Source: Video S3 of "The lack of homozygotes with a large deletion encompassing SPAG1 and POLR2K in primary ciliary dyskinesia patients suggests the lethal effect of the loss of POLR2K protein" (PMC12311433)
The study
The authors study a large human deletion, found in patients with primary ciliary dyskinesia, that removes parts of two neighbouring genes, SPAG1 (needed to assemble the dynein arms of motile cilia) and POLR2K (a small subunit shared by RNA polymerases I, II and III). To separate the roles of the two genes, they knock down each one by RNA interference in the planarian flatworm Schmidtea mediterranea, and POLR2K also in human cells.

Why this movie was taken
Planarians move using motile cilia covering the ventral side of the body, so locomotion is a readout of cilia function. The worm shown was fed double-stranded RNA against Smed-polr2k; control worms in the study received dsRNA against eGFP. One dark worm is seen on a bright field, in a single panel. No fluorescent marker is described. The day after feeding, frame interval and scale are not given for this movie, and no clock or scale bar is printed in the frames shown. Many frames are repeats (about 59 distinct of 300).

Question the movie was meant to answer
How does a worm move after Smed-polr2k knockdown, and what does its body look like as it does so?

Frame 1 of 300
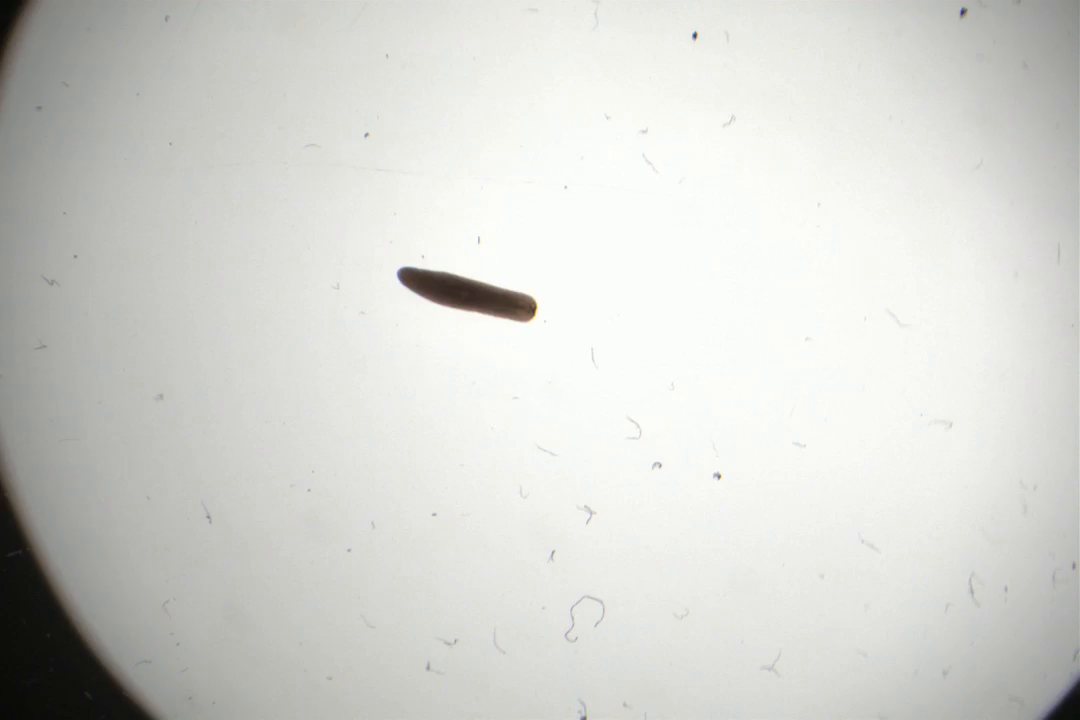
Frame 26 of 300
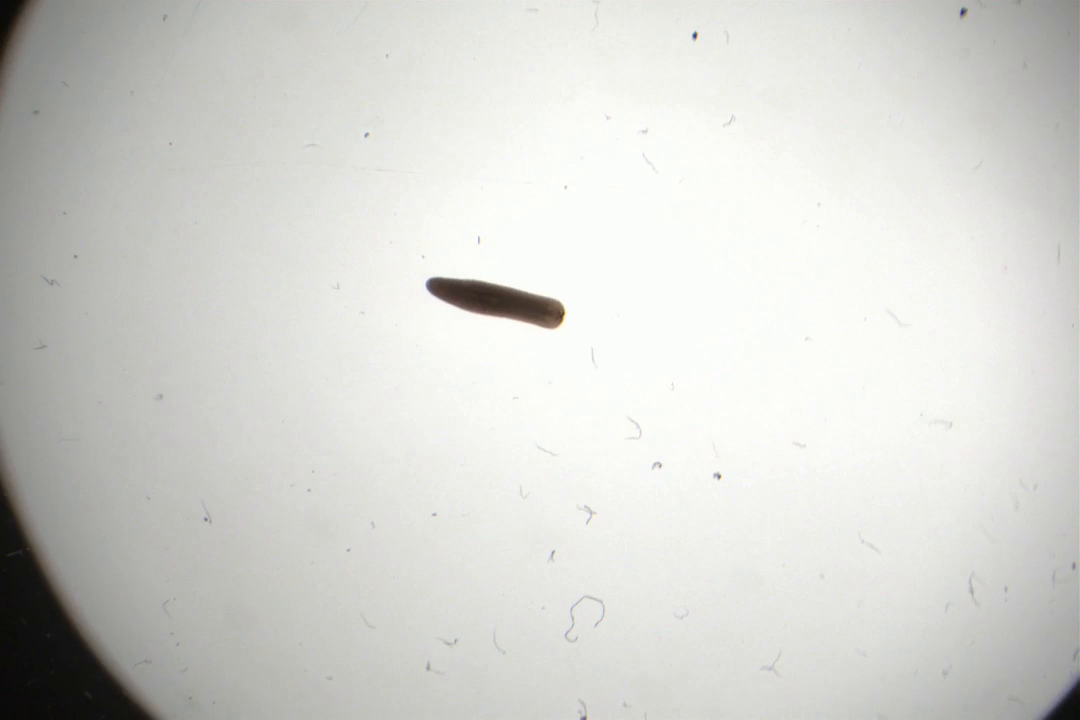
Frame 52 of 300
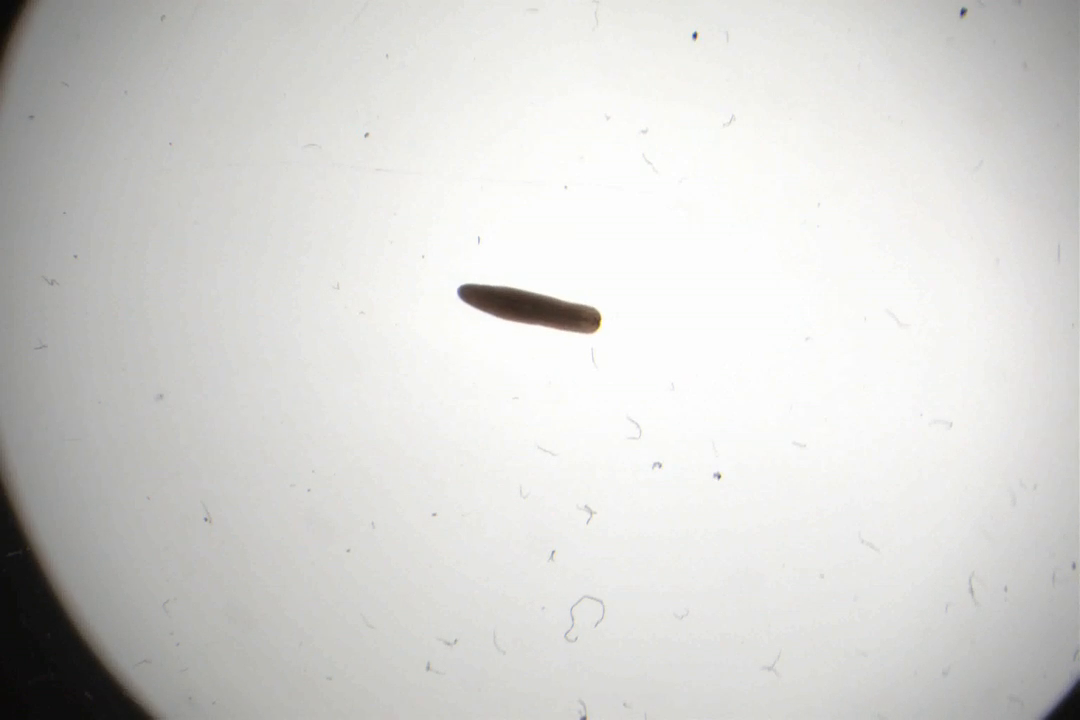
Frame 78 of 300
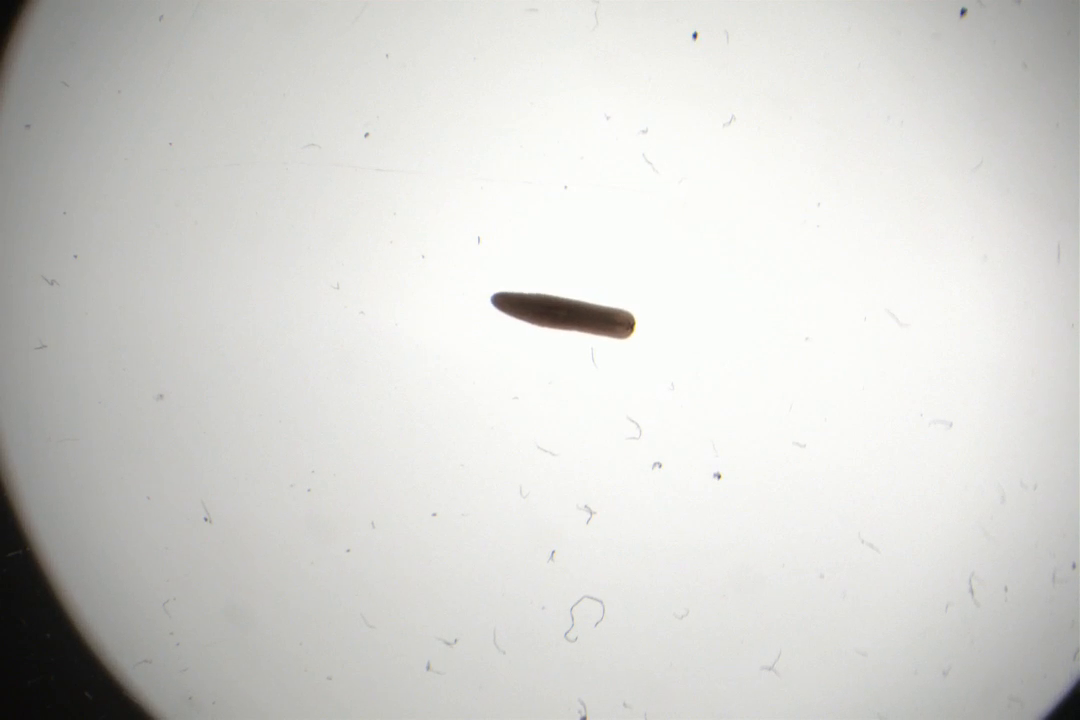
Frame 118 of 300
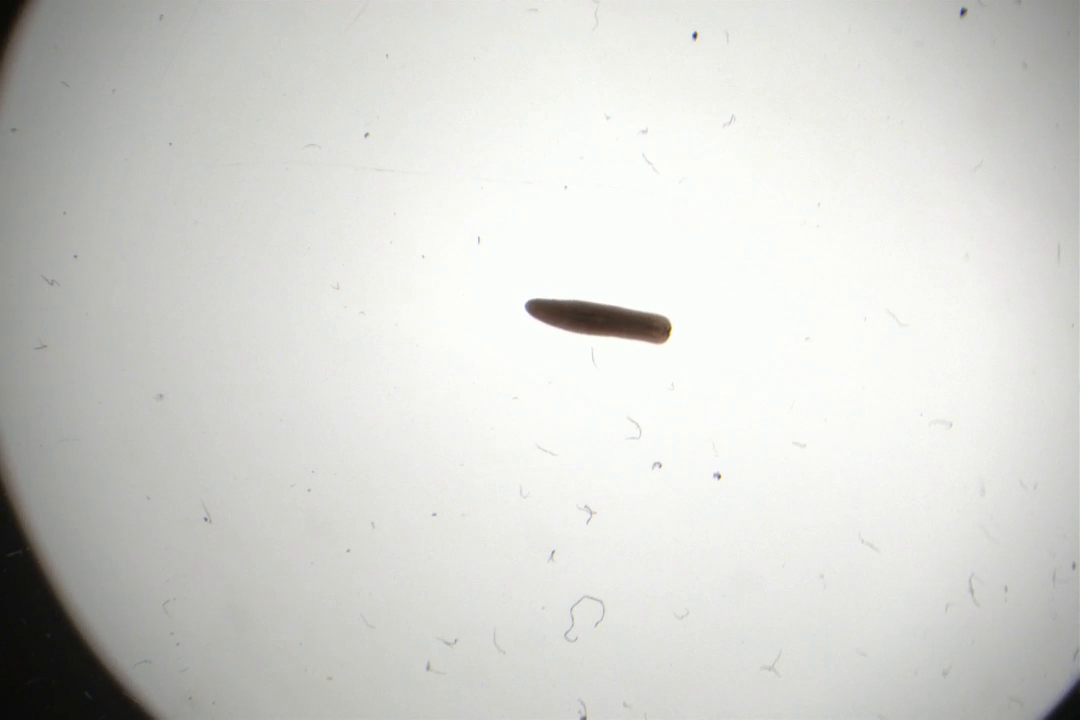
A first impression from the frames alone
Smooth gliding is preserved in a worm whose head outline looks abnormal. Seen: the worm glides blunt end first for about two body lengths. Head and tail stay in step, there is no shorten-and-stretch cycle, and the leading end stays squared and pale throughout. Known: ventral cilia drive gliding, and neoblasts continually renew planarian tissue. Inference: losing a subunit shared by all three RNA polymerases may affect renewal of the head before it affects cilia that already carry dynein arms. If so, the POLR2K part of the deletion would contribute a tissue-maintenance defect separable from the SPAG1 motor defect. One worm, with no view before treatment, cannot establish this.

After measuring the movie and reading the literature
Worm glides normally while its head recedes
One flatworm depleted of a shared RNA polymerase subunit still glides without inching although its head tip is blunt and carries a dark notch, matching the head regression without loss of movement that the paper itself reports.

The observation is confirmed for 1 of 1 polr2k movie, one worm. It glides 2.13 body lengths with length varying 1.4%, and its tail never stops (0 of 19 equal steps). The same measure detects inchworming in the spag1 movie, where the tail stops or reverses in 6 of 90 steps and head and tail are out of phase (r=-0.43 against 0.88 here). Which comparison movie is the control I infer from gait and the text's order.

The head is abnormal, but not quite as described. A pale front is common to all three worms, and 23 of 70 sampled frames of the contracting spag1 worm are as blunt. Two things distinguish this worm: it stays blunt without contracting (0.73±0.04 against 0.53±0.03, no overlap with the gliding control), and its tip carries a dark midline notch. The tip is darker than the tissue behind in 46 of 46 frames. Against this, the separation from the control is complete only with a narrow window (33 to 43 of 46 with a wide one), and contrast fades along the clip. Figure 1D shows a similar notch in 2 of 2 day-3 polr2k images and 0 of 2 controls, though one image could be this worm.

The interpretation is partly supported. The test it needs is which fails first: stem cells, head tissue or cilia. That cannot be run here, and I found no planarian stem-cell, mitosis, ventral cilia or beat-frequency data in the paper. What is seen is a damaged-looking head on a worm that glides. Regression, ciliary drive and failed renewal are inferred. The separation from the spag1 motor defect is the authors' own conclusion: head regression, lysis and death, with no motility impairment before lysis, citing this movie, and a probable stem-cell cause.

One qualification. I found a speed measurement for spag1 and control worms only. This worm moves at 64% of the one control's speed, 90% per body length, slows, and steps less evenly (head-step CV 19% against 7%). So gait is preserved, while 'unimpaired' speed is open.

Head regression and lysis are familiar after planarian RNAi of essential genes, including core spliceosome components (PMC8807557), hsp60 (PMC9221281) and apob (PMC9249923). I found no other RNA polymerase subunit knockdown, but the source paper already reports this one. What is left as new is a set of numbers for one worm, so interest is low.

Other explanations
1. Ordinary head shape or posture (about 10%). For: 23 of 70 sampled spag1 frames are as blunt, and its head looks notched while contracting. Against: this worm is blunt in every frame without contraction, and the dark tip is absent from both other worms in the narrow-window test.
2. Wound, adhered debris or food at the tip (about 8%). For: only a few pixels, contrast fades. Against: 2 of 2 day-3 polr2k stills show a similar notch, though one could be the same worm.
3. Optical or compression artefact (about 2%). Against: field radius 629, 616, 612 px, no notch in the other movies.
4. Mild motility defect beneath a normal gait (about 25%, compatible with the best explanation). For: 64% of control speed, slowing, more variable steps. Against: 90% per body length; n=1 per condition; published controls vary (1.189±0.371 mm/s).

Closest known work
Nearest: PMC12311433 (source, opened): same gene, same movie, same conclusion. Left as new: only the numbers for this one worm (gait, head shape, relative speed).
PMC8807557 (opened, passages): RNAi of spliceosome-related genes prpf19, cdc5l, plrg1, prpf3, prpf8 in S. mediterranea gives head regression and lysis, e.g. prpf3 head regression 19/32, lysis 32/32. Same phenotype class from core RNA machinery; other genes, no locomotion in passages read.
PMC9249923 (opened, passages): apob RNAi; head regression common when functional neoblasts are lacking. Differs: reduced motility precedes head regression.
PMC9221281 (opened, passages): Djhsp60 RNAi; head regression with loss of neoblast markers and mitoses; proposes cathepsin L-related death. Different gene.
PMC4154299 (opened, passages): separates homeostasis dynamins (dynA-2, dynA-3) from a locomotion dynamin (dynA-1). Same logic, other genes.
PMC2267917 (Reddien screen): could not be opened.
Searches for planarian RNA polymerase subunit RNAi returned no other study; the search covers titles and abstracts only.

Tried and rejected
Paleness as an abnormality: rejected, all 3 worms have it.
Bluntness alone as a marker: rejected, 23 of 70 spag1 frames match it.
First head-tail correlation was confounded by repeated frames; redone on equal steps, then detrended.
Whole-body axis for head width: replaced by a local head axis.
Notch score: tested at three thresholds and two windows; the wide window separates worms less well.
Magnification difference: field radii agree within 3%.
Absolute speed: frame rate unknown. The mmc2:mmc3 ratio (3.5) agrees with the published 3.4, so I assume shared scale and rate; about 0.76 mm/s for this worm (inference).
Supplementary Figure 1 image: two attempts failed.

